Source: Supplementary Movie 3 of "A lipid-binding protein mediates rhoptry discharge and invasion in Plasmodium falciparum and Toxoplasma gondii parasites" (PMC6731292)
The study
The authors study RASP2, a protein at the tip of the rhoptries (secretory organelles of the parasite), by removing it and testing steps of the parasite life cycle. In P. falciparum, grown in human red blood cells, rapamycin given at the ring stage makes DiCre recombinase cut out the floxed, HA-tagged pfrasp2 gene (line iKO-PfRASP2-HA3).

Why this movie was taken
It is one of a pair, DMSO control and rapamycin-treated, filming late schizonts held with 1 µM Compound 2 to synchronise them, then washed. Single-panel DIC, no fluorescent marker, 37 °C; imaging began 3 min after washout, at 5 s intervals according to the methods. The printed number is relative time in seconds (0 to 251). No scale bar. The numbering conflicts between the text and the supplement list; from the file order this is probably the rapamycin-treated one, but the control is not excluded.

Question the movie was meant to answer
What do the schizonts and their merozoites do after the compound is removed, and does treatment to remove PfRASP2 change it?

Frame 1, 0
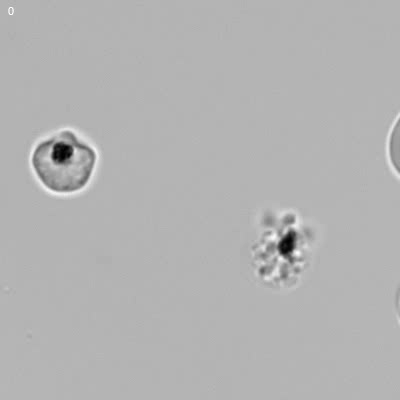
Two *P. falciparum* schizonts lie in this field at different stages of leaving their red cells. In a late schizont, daughter merozoites surround a residual body holding haemozoin, the crystal left from haemoglobin digestion, inside two barriers: the parasitophorous vacuole membrane and the host red cell membrane. In other work, Compound 2 blocks the cGMP-dependent kinase PKG; washing it out lets PKG trigger discharge of the protease SUB1 from exonemes, after which the vacuole breaks and then the red cell membrane ruptures. Freed merozoites then use micronemes and rhoptries to invade new cells. RASP2 sits at the rhoptry tip, so the experiment asks whether losing it affects this exit or only later steps.

The left schizont is still enclosed: a continuous, angular host outline surrounds compact, off-centre haemozoin, and individual merozoites are not resolved. The small bulge beside the pigment may be a pocket of host cell, but its identity is uncertain. The right schizont has apparently already opened: small rounded merozoites are packed around its pigment, a faint rim still traces part of the group, and two or three merozoites beside the pigment appear to lie outside it. That opening preceded this frame. Smooth partial outlines at the opposite edge are probably uninfected red cells, potential hosts. Nothing here reveals whether RASP2 is present.

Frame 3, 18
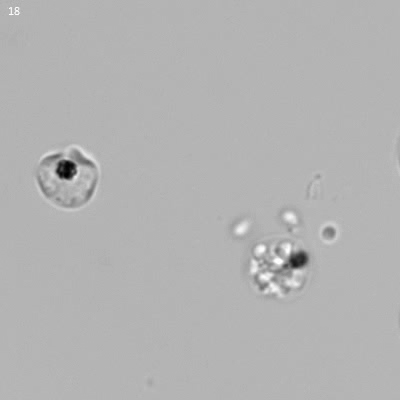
The opened schizont is releasing its merozoites through one side of the host cell. Those first crowded beside the pigment separate by clock 18, when three lie clear of the cluster, spread on the same side, while many others stay packed around the haemozoin. The thin, round outline around that remaining group is now complete enough to follow, probably the opened, haemoglobin-depleted red cell membrane still holding merozoites. In other work, the ruptured membrane curls outward and throws merozoites apart; here no curling is resolved, so recoil, diffusion or flow could each have carried these three. The light-to-dark differences among merozoites follow focus, not a change of state.

The other schizont remains closed. It keeps its bulge, and its edge only loses contrast with a change of focus, so no rounding or swelling can be claimed yet. No merozoite has met a red cell, so invasion remains untested.

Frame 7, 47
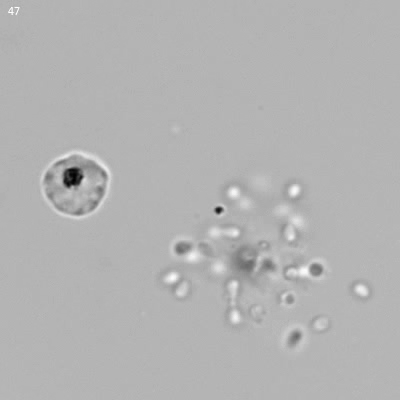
The opened schizont has completed its release in two phases. Until about clock 32, only a few merozoites had separated while the rest stayed packed around the haemozoin. The pack then loosened by clock 40, and by clock 47 roughly 20 merozoites lie scattered in all directions. This fits the known sequence in which a few merozoites leave through an opening before the red cell membrane curls and everts, driving out the rest. That membrane motion is not resolved here, so it remains inferred. The blurred dark body at the centre is probably the residual body with its haemozoin out of focus, perhaps with collapsed membrane; the compact dark grain nearby has only about an eighth of the area the pigment had at clock 32, so it could be at most a fragment of it. Some merozoites remain in pairs, one joined by a thin strand, possibly residual attachment or chance overlap.

The other schizont loses its bulge and notch between clocks 32 and 40 and becomes rounder, without measurable enlargement. This is probably the rounding of the vacuole known to precede rupture, although rotation could contribute. It remains closed. Exit and dispersal work in this cell; invasion is still untested.

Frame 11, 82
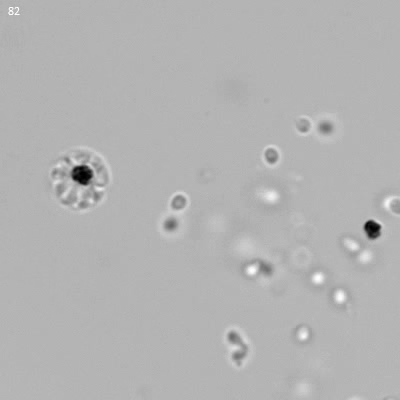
The second schizont has begun the last stage before exit: between clocks 74 and 82 its contents abruptly resolve into merozoites arranged like petals around now more central haemozoin. In the same step the host interior, until then darker than the medium, comes to match it, leaving only a thin, pale outline. In other work, this sudden loss of contrast with newly visible merozoites marks rupture of the vacuole membrane and coincides with permeabilisation of the red cell membrane, seconds before that membrane breaks (PMC5500368). Vacuole breakdown with haemoglobin leakage is therefore probable; a focus shift may contribute. No merozoite has left.

The freed brood keeps spreading, and many merozoites leave the focal plane or field, probably by diffusion and flow. The thread-linked pair apparently stays joined as it drifts, favouring real attachment over chance overlap. That brood's main pigment body comes back into focus by clock 67, now bare of merozoites, while very faint rings about one merozoite wide appear around its rupture site, probably vesicles of its spent host membrane. No merozoite contacts a red cell.

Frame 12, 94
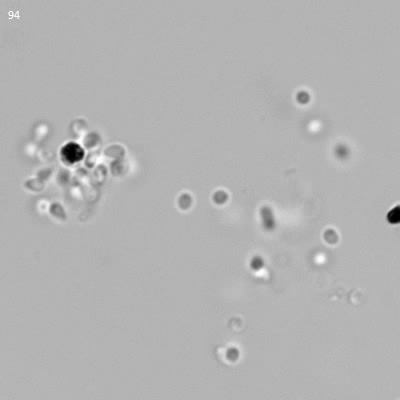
The second schizont has now ruptured: within 12 seconds of its merozoites becoming visible in the pale host cell, the enclosing outline is gone and they spread across nearly twice the former width. This supports reading clock 82 as vacuole breakdown with red cell leakage just before rupture. In other work, the SUB1-activated protease SERA6 cuts β-spectrin, so the red cell skeleton gives way and the membrane tears (PMC8167364). That probably happened here, but no enzyme is visible.

The merozoites separate as individual cells, some showing a pear shape with one narrower end, while haemozoin remains one compact body beside them. They move outward on several sides, which suggests membrane recoil or released tension rather than swimming, though flow may add to it. A faint curved strand trailing below the cluster may be collapsed host membrane.

The first brood keeps drifting, and its thread-linked pair can no longer be followed confidently. Exit has now succeeded twice; invasion remains untested.

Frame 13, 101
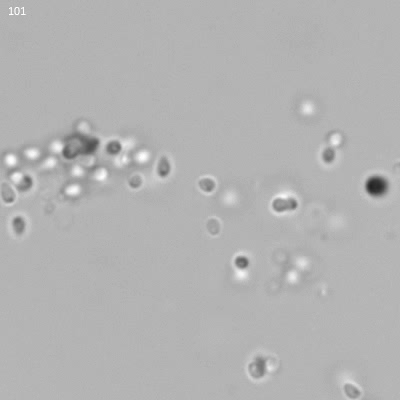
The second brood has completed its dispersal: within 7 seconds the merozoites go from a loose cluster to roughly 18 separate cells, strung out on both sides of the rupture site. They lie at different focal heights, so the brood has spread in depth too. Outward movement on opposite sides again favours a push from the opening membrane over flow alone, although the elongated spread may reflect flow or the tear's orientation. This brood separates faster than the first one appeared to, without a comparable pause after only a few cells had left.

A broad, irregular dark body stays at the centre. It keeps most of the darkness the haemozoin had at clock 94, and the first brood's pigment blurred in the same way after release, so this is probably the residual body lifted out of focus with a merozoite overlapping it, perhaps with some collapsed membrane. The strand I tentatively called membrane at clock 94 is not recognisable now, so that reading remains unconfirmed.

Among the first brood's cells, an elongated body resolves into two touching lobes, probably two merozoites still attached. No red cell is contacted.

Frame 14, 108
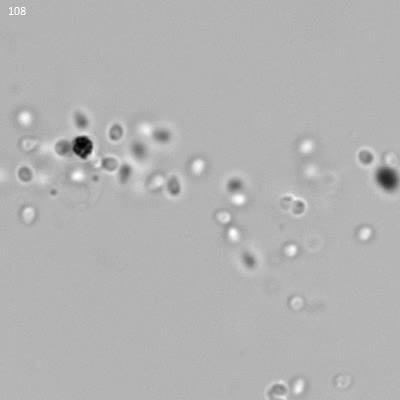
The second brood's merozoites have now largely separated from the residual body, so release from this host cell looks essentially complete. The haemozoin comes into focus as a compact, granular mass at the rupture site, with only one merozoite apparently touching it. A very faint curved outline beside it may be the emptied red cell membrane, and two tiny dark grains may be haemozoin fragments or debris.

After the fast burst, the merozoites are spreading more loosely, some toward the first brood. The first brood's haemozoin, which cannot swim, also shifts in that direction, so flow probably contributes now that any membrane recoil is spent.

The two-lobed body resolves into two distinct but still touching merozoites, supporting persistent attachment. No red cell is contacted, so these frames still say nothing about the invasion steps that follow exit.

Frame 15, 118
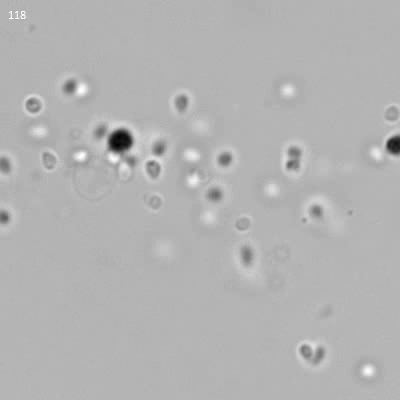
The second brood has passed from expulsion into passive dispersal, leaving its emptied host behind. The faint outline suspected at clock 108 is now a thin, nearly round ring beside the haemozoin, with no pigment or merozoites resolved inside, which supports reading it as host membrane. It is only two to three merozoites wide, small for a red cell, so it is probably a shrunken or vesiculated remnant; in other work, the membrane curls and breaks into vesicles after rupture.

Several merozoites, one clearly pear-shaped, lie close to the haemozoin, perhaps still loosely attached or simply overlapping at different depths. The two pigment bodies move in different directions, so a single uniform flow, as I implied at clock 108, is too simple; local or depth-dependent currents are likelier.

The touching first-brood pair apparently persists, shifting much as that brood's pigment does, which suggests passive transport. Another V-shaped pair is now distinct. No merozoite contacts a red cell, so invasion is still untested.

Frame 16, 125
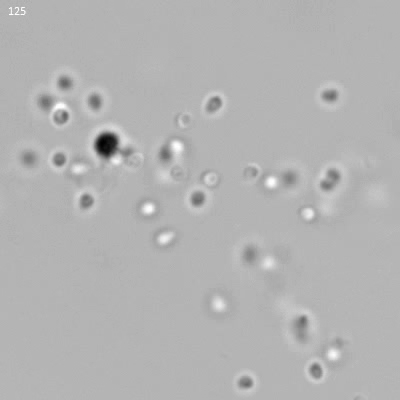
The second brood is now dispersing passively, but a few merozoites appear tethered to the spent residual body. Three bodies beside the haemozoin, probably merozoites lying at different depths, keep nearly the same spacing while turning about 50 degrees around it, and all four shift together. Such rigid rotation is unlikely from chance overlap, so real attachment is now favoured over the depth overlap I allowed at clock 118. The link may be incomplete cytoplasmic separation or sticky membrane remnants; neither is resolved. Most siblings are free, so this is probably a minor remainder rather than failed exit.

The free merozoites rearrange without sustained directional movement that would suggest gliding. The first brood's two-lobed pair tilts yet stays joined while drifting, and that brood's haemozoin leaves the field. The V-shaped pair cannot be matched confidently.

The host membrane ring is no longer clear; defocus or drift could explain this as well as breakdown. No red cell is recognisable here, so invasion has no local target.

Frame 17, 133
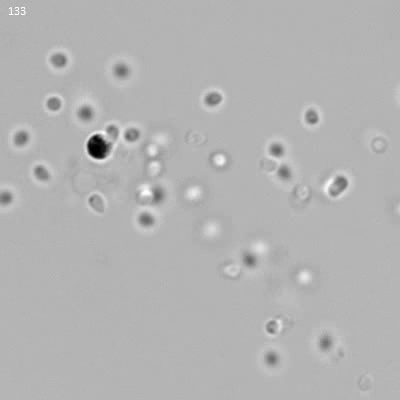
The second brood continues to disperse passively, and its residual body now holds fewer merozoites than I suggested. With the haemozoin in focus, one pear-shaped merozoite touches it, a second lies just beyond across a visible gap, and no third can be identified. My tethering of three at clock 125 was therefore too strong: some have come loose or were only overlapping, and only one attachment remains plausible.

A very faint, nearly round outline reappears about one pigment width from the haemozoin. This is probably the membrane remnant seen at clock 118, so its absence at clock 125 was more likely defocus than breakdown.

The free merozoites keep their compact or pear shape, with no sign of swelling or lysis. They reorient and shift in differing directions, consistent with diffusion and local flow; gliding cannot be excluded at this sampling. The first brood's touching pair apparently persists. No red cell is recognisable nearby, so invasion remains untested.

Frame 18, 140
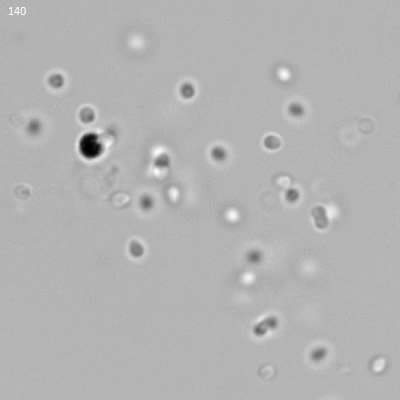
The second brood keeps dispersing passively. One merozoite probably remains tethered to its residual body: as the haemozoin shifts slightly, a defocused body on the same flank keeps nearly the same spacing. This strengthens the single attachment I favoured at clock 133, although a bright body overlapping it could be a second merozoite at another depth. Another merozoite now lies beside the pigment, separated by a clear gap.

Lower in the field, two merozoites that lay at different focal heights now appear together as a joined, two-lobed body. This could be an attached pair tilting into focus, or a chance encounter. The first brood's two-lobed pair apparently persists too, turned and displaced.

The faint membrane remnant remains near the haemozoin, supporting defocus as the reason for its earlier disappearance. Free merozoites shift in mixed directions without swelling or lysing, consistent with diffusion and local currents. No red cell is recognisable, so invasion stays untested.

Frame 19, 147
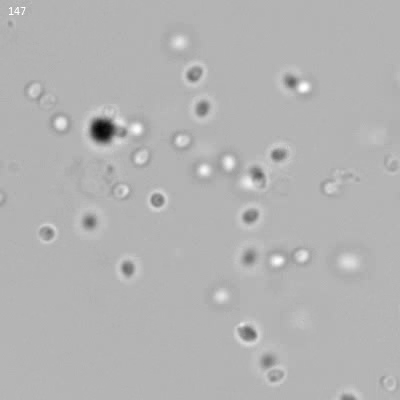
The second brood's residual body is now separating from its spent host membrane. The haemozoin moves about half to one pigment width away, while the faint round outline and its small dark spot stay almost in place. The two are therefore not firmly joined; the membrane may be stuck to the chamber floor, or simply lie in stiller fluid. A merozoite at the outline's edge also barely moves, so it could be stuck there or just nearby.

A small body still touches the haemozoin on roughly the same flank, which keeps one tethered merozoite plausible, though its identity is uncertain at this focus. The three overlapping bodies beside the pigment are no longer stacked, favouring chance overlap. The two-lobed body lower in the field now looks like one compact body, perhaps a pair tilted end-on, so its attachment remains unproven.

A beaded strand beside one merozoite may be vesiculated membrane or debris. No lysis or red cell contact appears; invasion remains untested.

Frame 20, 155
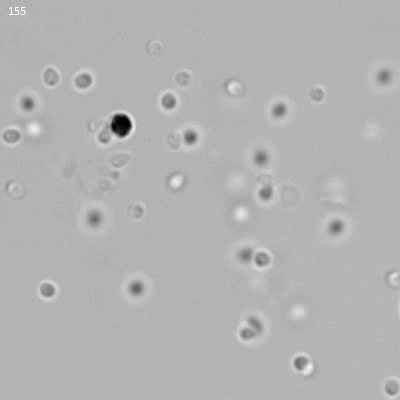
The second brood remains in passive dispersal, while its residual body drifts independently of the spent host membrane. The haemozoin moves almost another pigment width, yet the faint membrane remnant and its dark spot barely shift, strengthening the view that the two are not firmly joined. The merozoite at the remnant's edge has gone from that place, so it was probably just nearby rather than stuck, as I suggested at clock 147.

A pear-shaped merozoite now lies against the haemozoin, its narrower part toward the pigment, but on nearly the opposite flank from the earlier contact. The residual body may have turned with its tethered merozoite, or a different merozoite may have drifted in; the interval is too long to decide. The narrow part could be the apical end or a stretched basal connection.

Lower in the field, two lobes reappear almost where the compact body lay, favouring an attached pair that tilts. Free merozoites keep their shape. A bright rim at the far margin is probably one of the red cells seen there at the start; a merozoite lies near it, but that cell is outside the view, so invasion remains untested.

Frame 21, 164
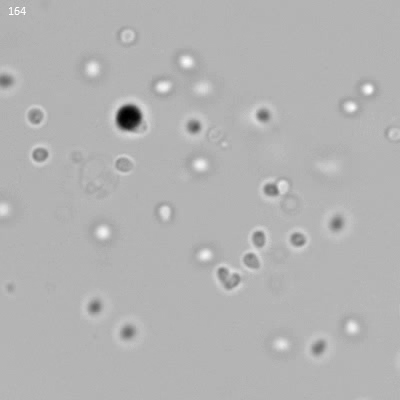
The second brood stays in passive dispersal, and its emptied host membrane is now the best-resolved part of what it left behind. The membrane appears as a thin, irregularly round outline, slightly over two merozoites wide, in almost the same place, while the haemozoin has moved about another third of its width away. This strengthens the view that the residual body and membrane are separate. A merozoite lies against the outline, close to where a faint oval body lay at clock 155, so light sticking there is possible again.

The pear-shaped merozoite is no longer seen on the haemozoin's former contact flank; a small faint body now touches another side. Rotation of a tethered merozoite or exchange of neighbours fits equally well, so the evidence for tethering has weakened.

A joined V-shaped pair lies about three merozoite widths from the earlier two-lobed body. If they are the same, this favours real attachment carried by flow, but the match is uncertain. Free merozoites show no obvious lysis, and no red cell is recognisable, so invasion remains untested.

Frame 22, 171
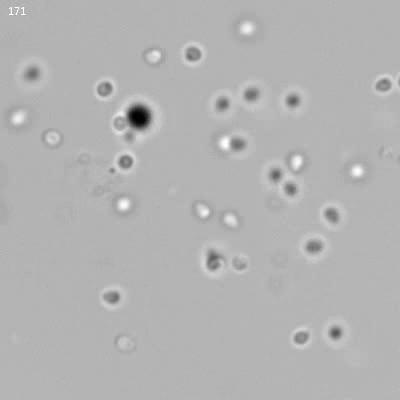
The second brood continues its passive dispersal, with no sign that any merozoite is swimming in a set direction or losing its shape. Its residual body drifts on by somewhat over a third of the haemozoin's width and now has two neighbours: a full-sized merozoite against one flank and a smaller, blurred body just beside it. The small body seen at clock 164 lay on a different side, so the residual body may have turned while holding it, or new neighbours may have arrived. Tethering stays possible but unproven.

The spent host membrane is fainter and more irregular but has barely moved, as has the merozoite at its edge. That merozoite's stillness among drifting siblings favours light sticking, or rest in stiller fluid, slightly more than before.

The V-shaped pair has probably moved about one merozoite width and tilted out of focus, yet still appears joined, which modestly supports attachment. No red cell is recognisable, so invasion remains untested.

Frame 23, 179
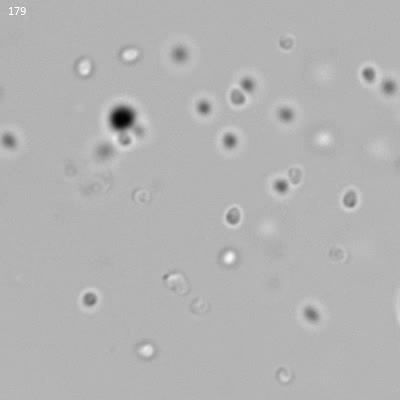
The second brood's residual body is turning while it probably still holds two neighbours, most likely merozoites. At clock 171 a full-sized merozoite and a smaller blurred body sat beside the haemozoin; two bodies now lie about 80 degrees further round, at nearly the same distances from it and from each other. Two chance neighbours would rarely keep that geometry, so I now favour attachment again, though the long interval leaves the match unproven. Incomplete cytoplasmic separation or sticky membrane could form the link.

The residual body drifts about two-thirds of a pigment width, and several nearby free merozoites appear to shift the same way by roughly one merozoite width, suggesting a local current rather than gliding. The host membrane remnant is fainter and fragmentary, and its edge merozoite has left that place, which weakens the sticking I favoured at clock 171.

The V-shaped pair may persist as a larger, paler body two to three merozoite widths away. The bright rim of a probable red cell shows again at the far margin, but no merozoite is seen engaging it, so invasion remains untested.

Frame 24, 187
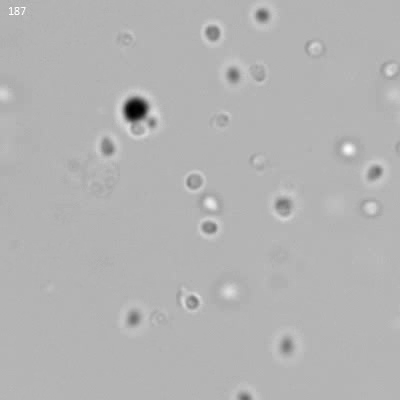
The second brood's residual body now gives its best evidence of real attachment: the haemozoin drifts a little over half its own width, and the two bodies on its flank travel with it, keeping almost the same spacing and direction. A free merozoite close by shifts much less, so a shared current alone does not easily explain this joint movement. One passenger is merozoite-sized, but the other, now sharper, looks only about half as wide. I was therefore too quick at clock 179 to call both most likely merozoites; the smaller one could be a fragment of residual cytoplasm or membrane, or a merozoite seen partly out of focus.

The spent host membrane remains almost in place as a faint, irregular, granular outline, still independent of the residual body. The free merozoites continue to disperse and change depth in mixed directions, with no obvious lysis; individual matches are too uncertain to identify gliding. No red cell is recognisable, so invasion remains untested.

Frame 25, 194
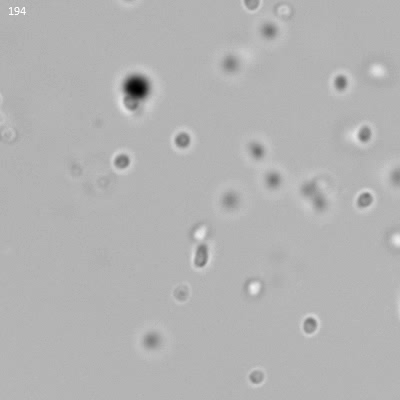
The second brood's residual body still carries its merozoite-sized passenger. The haemozoin drifts about its own width, and this body stays pressed to the same flank, swinging only about 25 degrees around it, which again favours attachment of that one over chance overlap. The smaller passenger is no longer distinct. It may have turned beneath the merozoite, where only a vague smear remains, or come loose, so its link is now less certain. The emptied host membrane and its spot barely move, still independent of the residual body.

Lower in the field, two neighbouring bodies, now one compact and one elongated, have probably shifted together by about one and a half merozoite widths with their spacing kept. A shared current or a link could do this. The elongation may be a merozoite turned side-on or an overlapping pair. A blurred, joined cluster may be the V-shaped pair returning. Free merozoites show no obvious lysis. The rim of a probable red cell shows at the far margin without visible engagement, so invasion remains untested.

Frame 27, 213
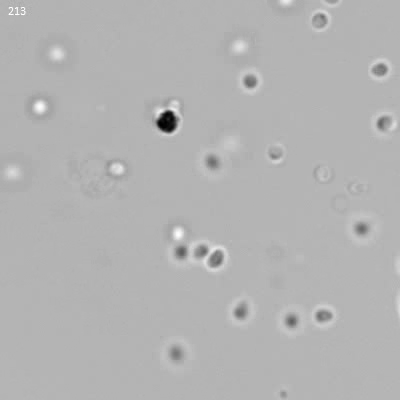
The second brood is still dispersing passively, while its residual body turns and drifts with probable passengers. Up to clock 202 the haemozoin moves little, and the merozoite-sized body stays on the same flank while swinging about 50 degrees around it. By clock 213 the haemozoin has moved nearly two of its own widths further, and two bodies sit on nearly the opposite flank. Continued rotation of an attached merozoite would explain one of them, and the other may be the small passenger re-emerging, but replacement by new neighbours is not excluded.

The host membrane, again visible as a granular, irregular outline about three merozoites wide, has not followed. A merozoite stays at its rim throughout while changing focal depth, which revives light sticking, or shelter in still fluid, as an explanation.

Lower in the field, two merozoites now touch side by side, perhaps the elongated body seen at clock 194 turned into view. The blurred V-shaped cluster resolves into two distinct neighbours at clock 202 and is then lost among faint bodies, so its attachment is less certain. A probable red cell's rim stays at the far margin, but no merozoite visibly engages it, and invasion remains untested.

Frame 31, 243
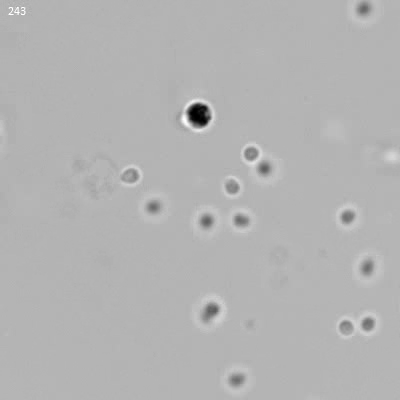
The second brood remains dispersed, and two associations now look more like real attachment. The residual body turns while carrying company: at clock 227 an elongated merozoite lies pressed along the haemozoin, and by clock 236 two bodies sit on nearly the opposite flank. By clock 243 only a bright smear remains there, so the passengers have probably rotated beneath the pigment, although one may have detached.

Lower in the field, a joined pair can be followed from clock 220, drifting about two merozoite widths while tilting without separating. This favours incomplete separation or adhesion over chance overlap.

One merozoite keeps its place beside the stationary host membrane to within about two-thirds of its own width; a second lies next to it at clock 236 and is gone by 243. Most free merozoites move further in a single interval, so light sticking at the rim is now favoured, though shelter in still fluid is possible.

Free merozoites keep their shape. Both schizonts have completed exit; if this is the treated culture, that fits RASP2 being dispensable for egress. The rim of a probable red cell shows at the far margin until clock 236, but no merozoite is seen engaging it, so invasion remains untested.

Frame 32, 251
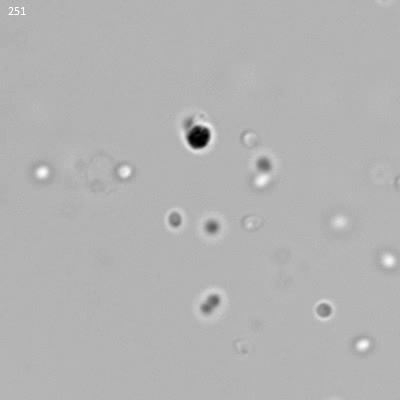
The second brood ends the movie dispersed, with its residual body still apparently carrying passengers. The haemozoin drifts nearly its own width, and a blurred body, with a tiny granule beside it, now sits about 75 degrees further round from the smear seen at clock 243. This fits passengers turning back into view and makes the detachment I allowed less likely, though the interval leaves new neighbours possible. The body could be a merozoite or residual cytoplasm.

The joined pair lower in the field resolves into two distinct lobes still in contact, having barely moved, which supports incomplete separation or adhesion. The emptied host membrane stays in place as a faint granular outline, with a merozoite at its rim.

The free merozoites show no obvious lysis or directed movement. Both schizonts completed exit, so if this is the treated culture, RASP2 is probably not needed for egress. With no recognisable red cell to engage, the movie cannot show whether these merozoites could attach, discharge rhoptries or invade.

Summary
A mature schizont holds its merozoites and haemozoin-containing residual body inside a vacuole within the red cell. In other work, relieving PKG inhibition triggers SUB1 release, vacuole breakdown with red cell permeabilisation, then rupture. Two schizonts leave here. The first had probably opened before clock 0: a few merozoites separate by 18, the rest stay packed until about 32, and all scatter by 47. The second rounds up between 32 and 40. Between 74 and 82 its host cell loses contrast and its merozoites become visible, the known sign of vacuole rupture coinciding with permeabilisation (PMC5500368). It ruptures by 94, and its brood is spread on both sides by 101 and largely clear of the residual body by 108. Such rapid outward spread suggests membrane recoil, though no curling is resolved. Until 251 the merozoites drift, tilt and change depth, without obvious lysis or directed gliding. The residual body drifts away with probable passengers, while the emptied host membrane barely moves.

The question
Partly. The movie clearly shows what the schizonts do after washout: both release separate, intact-looking merozoites that disperse (clocks 0–47 for the first; 74–108 for the second). The paired movie, probably the DMSO control by file order, shows the same steps in two schizonts: contrast loss, rupture within about 7 seconds and dispersal. There one brood stays partly clumped to the end, so dispersal here is at least as complete. Comparison therefore reveals no egress block, and if this is the rapamycin culture, PfRASP2 is probably not needed for egress. The treatment is unconfirmed, loss of the protein is not visible, and two schizonts per movie cannot exclude subtle delays. Probable red cells lie only at the edge of the field (clocks 0–25, and a rim at 155 and from 179 to 236), and no merozoite visibly engages one, so attachment, rhoptry discharge and invasion remain untested.

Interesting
First, the two schizonts release differently: one pauses after a few merozoites leave, the other scatters within seconds. Membrane opening or stored tension may differ. The contrast is moderately certain, but the first cell's start was missed. High-speed imaging of many cells with a labelled red cell membrane would test it.

Second, some merozoites stay joined, notably a pair followed from 220 to 251, and bodies appear to rotate with the second residual body, whereas the first one is bare when it is back in view at 67. In the paired movie up to four merozoites surround one residual body, so such clinging is not peculiar to this culture. Incomplete cytoplasmic separation or adhesion could explain this, perhaps influenced by the Compound 2 hold. I am fairly confident of that pair, less of the passengers. A merozoite membrane marker, serial electron microscopy and varied arrest times could separate these.

Third, the host membrane remnant stays nearly still from 140 to 251 while the residual body drifts away. Two faint rings at the first rupture site, probably vesicles of that host membrane, are just as still. Both sets of remnants are therefore probably stuck to the chamber and not firmly joined to the residual body, though still fluid at the floor is possible. Labelling red cell and vacuole membranes separately, under controlled flow on passivated glass, would test both ideas.

